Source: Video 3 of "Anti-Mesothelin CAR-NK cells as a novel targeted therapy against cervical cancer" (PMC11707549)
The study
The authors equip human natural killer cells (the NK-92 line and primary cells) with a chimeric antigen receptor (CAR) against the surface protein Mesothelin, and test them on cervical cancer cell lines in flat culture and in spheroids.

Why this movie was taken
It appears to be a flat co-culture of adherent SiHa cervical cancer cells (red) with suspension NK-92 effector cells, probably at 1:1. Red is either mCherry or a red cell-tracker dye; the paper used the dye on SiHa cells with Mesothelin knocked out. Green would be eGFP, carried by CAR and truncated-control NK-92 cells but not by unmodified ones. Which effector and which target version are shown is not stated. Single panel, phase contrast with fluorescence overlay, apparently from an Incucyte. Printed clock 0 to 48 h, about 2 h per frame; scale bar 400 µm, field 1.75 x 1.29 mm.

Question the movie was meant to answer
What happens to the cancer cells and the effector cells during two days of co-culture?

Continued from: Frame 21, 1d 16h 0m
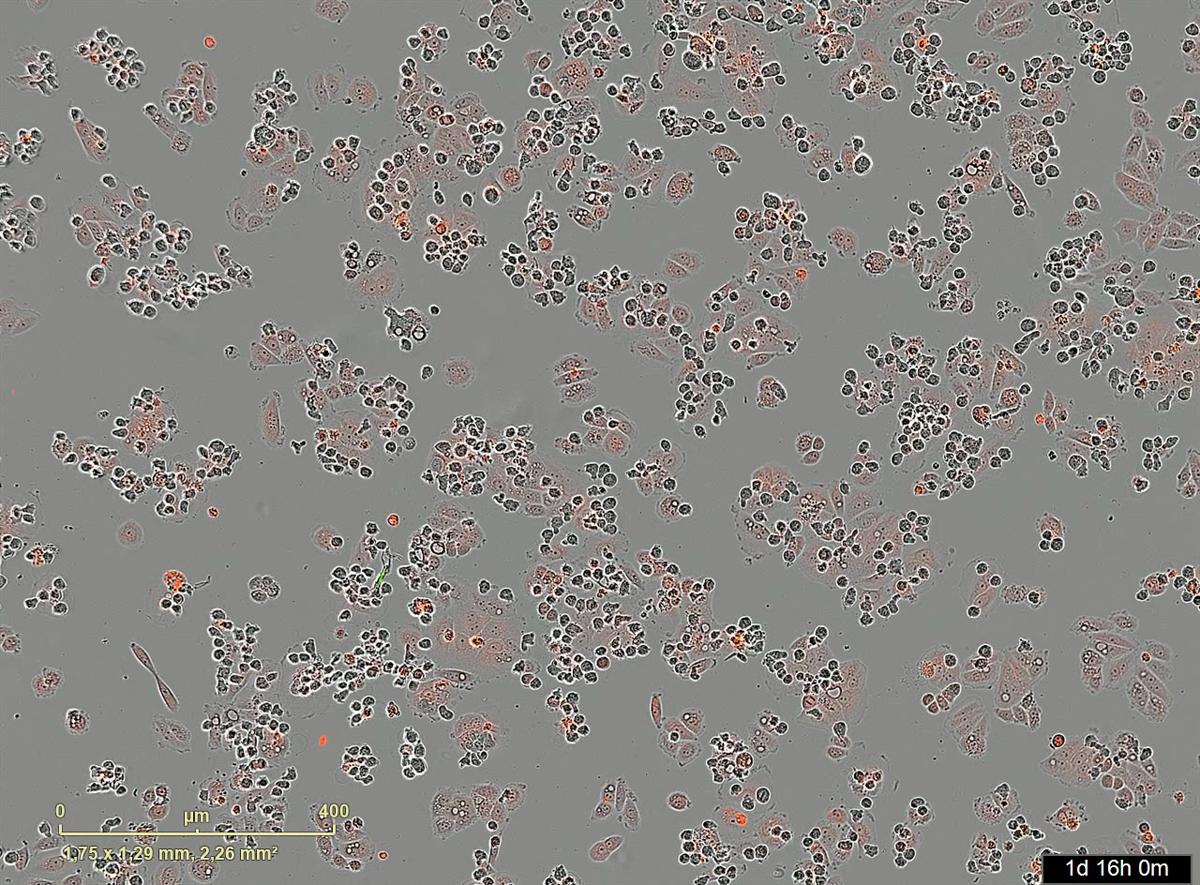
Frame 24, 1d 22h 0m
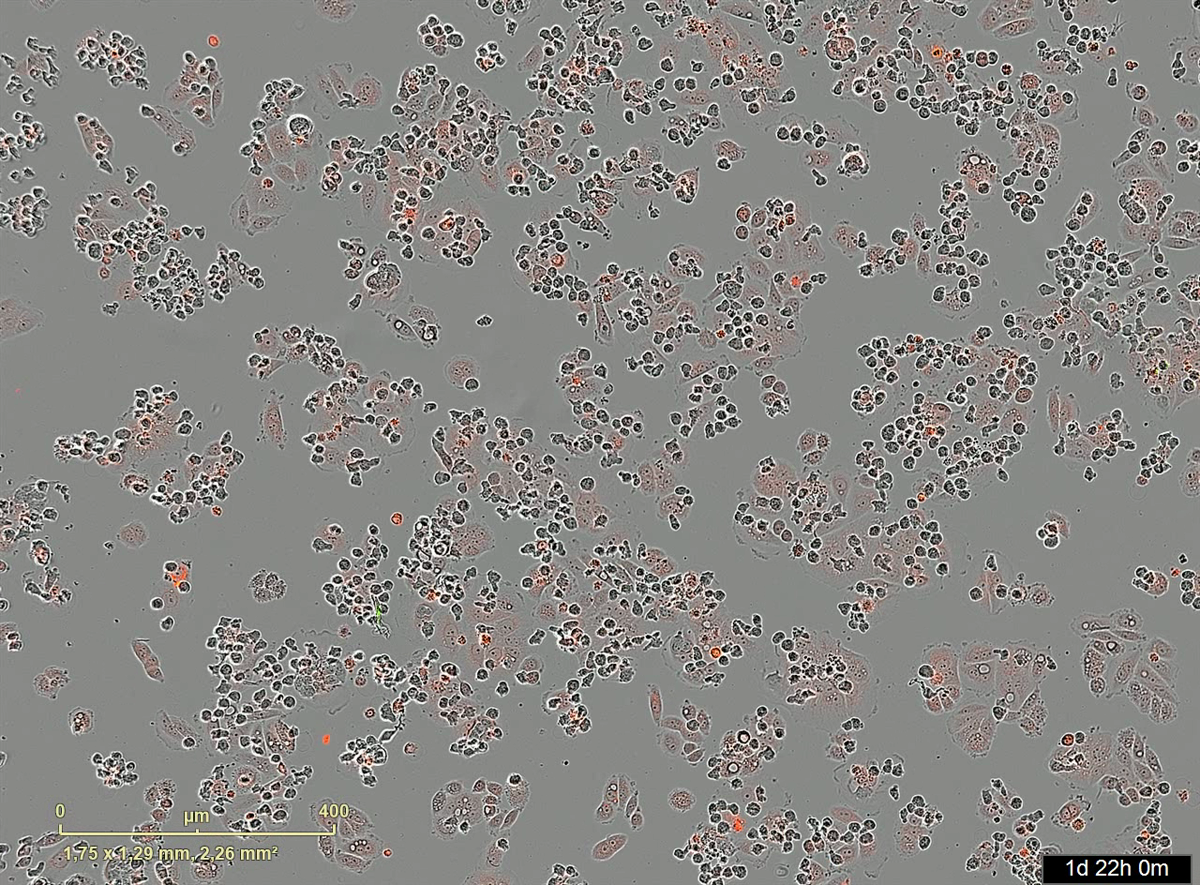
The tumour cells tolerate crowding and keep dividing. The large unlabelled cell still lies over the vacuolated tumour cells at 42 h as a bright-edged body beside a slim vacuolated one, and by 44 h a large body like it is back on the flat cell above. It leaves three spread tumour cells where two lay at 36 h, two of them clearly vacuolated, so they survived its visit and one probably divided.

The presumed NK-92 cells rearrange again, spreading along the elongated central island and over more of the broad sheet below it by 46 h. Flat tumour cells remain visible between them, so contact still does not produce general clearance, although hidden cells cannot be scored. Less crowded islands stay spread and vacuolated.

Well away from lymphocyte clusters, the two spindles born together at 22 to 24 h are still joined end to end at 42 h. At 44 h the lower one has drawn up against its sister as a bright sphere, and by 46 h the pair is a short chain of flattened lobes. Rounding and respreading within 4 h fits a second mitosis about 22 h after the first, a plausible cell cycle for a growing tumour line.

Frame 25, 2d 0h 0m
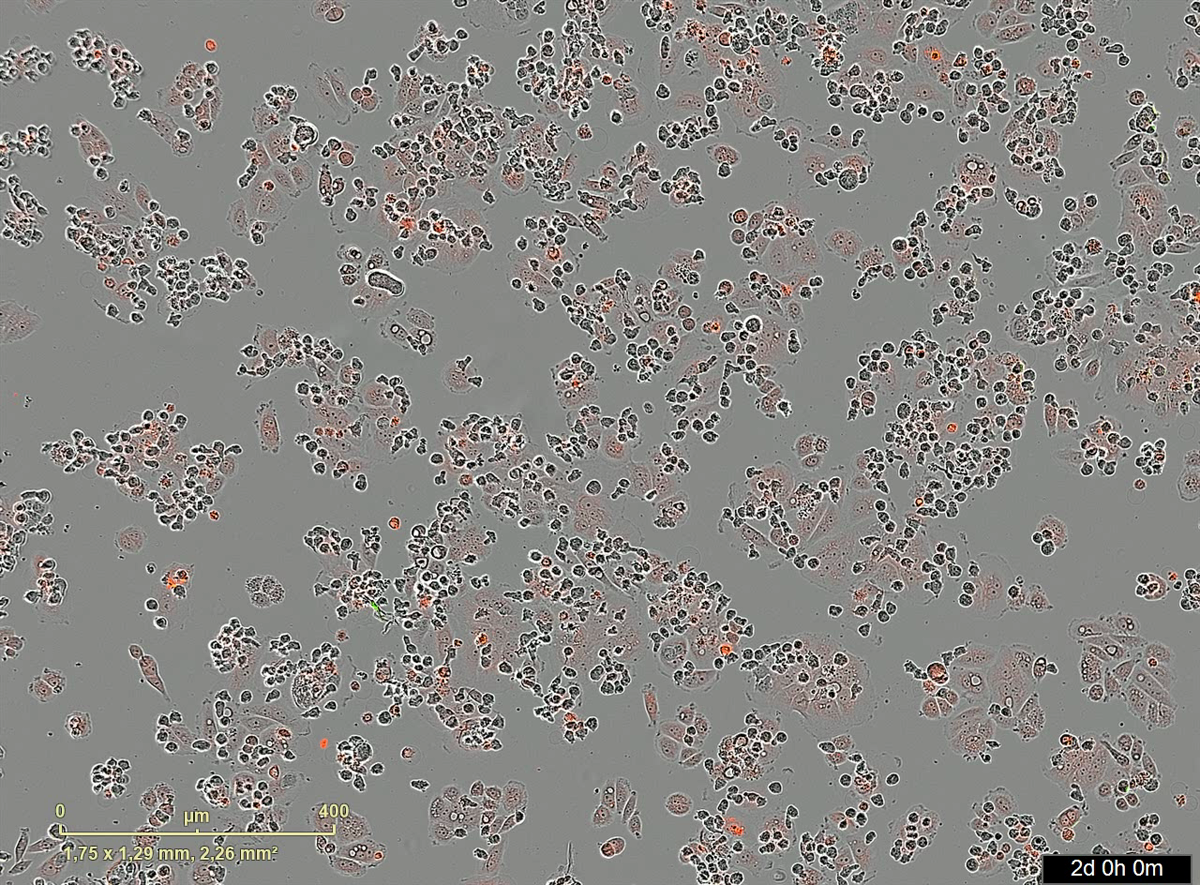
The tumour cells end two days as adherent, spread islands, and the presumed NK-92 cells persist among them without clearing them. As lymphocytes shift within one broad island, its tumour cells lie flat with straight shared borders at 48 h, so adhesion and cell-cell contact have survived crowding. The island below it also stays broad while lymphocytes rearrange across it. The spindle lineage away from the clusters is now a chain of at least three bodies, consistent with a further division.

Damage remains local and ambiguous. At another island's edge, a labelled cell now looks round and bright-edged, which could be mitosis or death. The large unlabelled cell has lengthened into an oval of nearly 50 µm across a flat tumour cell, whose nucleoli and spread margin are still visible beside it, so this contact too is tolerated.

Ineffective recognition, inhibitory signalling or resistance to granule killing could each explain this outcome. Absence of a CAR, of Mesothelin or of both would also fit: the lymphocytes remain almost entirely without eGFP, and the one bright strand is probably a fibre. Slowed tumour growth cannot be judged without a tumour-only control.

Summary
SiHa tumour cells must grip the substrate and spread to grow, while NK-92 cells crawl, adhere to targets and one another, and kill only if activating signals at a contact outweigh inhibitory ones. At 0 h most tumour cells were round, many beside unlabelled cells, presumably NK-92. By 12 h many had become spindle-shaped or polygonal and had begun forming islands, even under contact. Divisions ran from about 10 h to the end, with rounding, paired daughters and respreading; one spindle that divided at 22 h probably had a daughter in mitosis again at 44 h, while one cell pair born at 22 h apparently re-merged into a binucleate cell. From 24 h the presumed NK-92 cells gathered on the islands, covering much of the elongated central one by 36 h. Their partial departure by 40 h uncovered flat, cohesive tumour cells, so coverage had hidden cells rather than destroyed them. An apparent injury at 30 and 40 h was a large, motile, unlabelled cell crawling over tumour cells that survived. At 48 h broad islands persisted among at least three times as many dark, round, unlabelled cells as at the start.

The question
Largely. Tumour cells attach, spread, divide and mostly survive as islands, while the presumed NK-92 cells persist, cluster, regroup and increase. The 0, 12 and 30 h frames show establishment; 36 to 40 h shows survival beneath crowding; 48 h shows coexistence. Widespread clearance is absent, but some killing or slowed growth cannot be excluded: crowding hides targets, label intensity is not viability, and there is no death marker or tumour-only control. The study's companion movies help to place this one. In two of them many effectors glow with eGFP from 0 h; here almost none do, and the one bright strand is a frayed fibre present from the start, so unmodified NK-92 cells are likely. In the two companions whose tumour label stays bright, labelled area grew about fivefold beside eGFP-negative effectors but less than twofold beside eGFP-positive ones, so eGFP-carrying effectors can restrain SiHa cells. Survival here fits effectors without a CAR, facing targets that probably also lack Mesothelin. The files do not state either identity.

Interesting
1. Dark, round, unlabelled cells increase three- to fivefold in 48 h, depending on how they are counted. Effector proliferation is likely, fairly sure: a similar rise, about threefold, occurs in companions where the tumour label does not fade, so label loss is not the main reason, though settling could contribute. Test: label nuclei of each population separately, track divisions and add an EdU pulse.

2. Tumour label pales progressively, its typical intensity in labelled areas falling to about a third, while bright puncta remain. Total label holds until 12 h as cells spread, then falls to about half. One companion fades alike; two others keep their label. Dilution by division and vesicular sequestration suit a tracker dye better than replenished mCherry, so these are probably the dye-labelled Mesothelin-knockout targets. Moderate confidence, since bleaching could add to the loss. Test: image tumour cells alone with each label and stain Mesothelin.

3. Many tumour cells carry large, clear vacuoles, some for many hours, including cells away from clusters; one rim vacuole swelled by 24 h, then shrank. Such vacuoles are also common in the companion with fading label and eGFP-positive effectors, but rare in the stable-label one examined closely. They therefore seem to follow the target line or its dye, not the effector, suggesting tolerated endolysosomal or macropinocytic stress. The persistence is fairly certain, the cause is not. Test: culture each target line alone with and without dye, using dextran uptake, LAMP1 and a death dye.

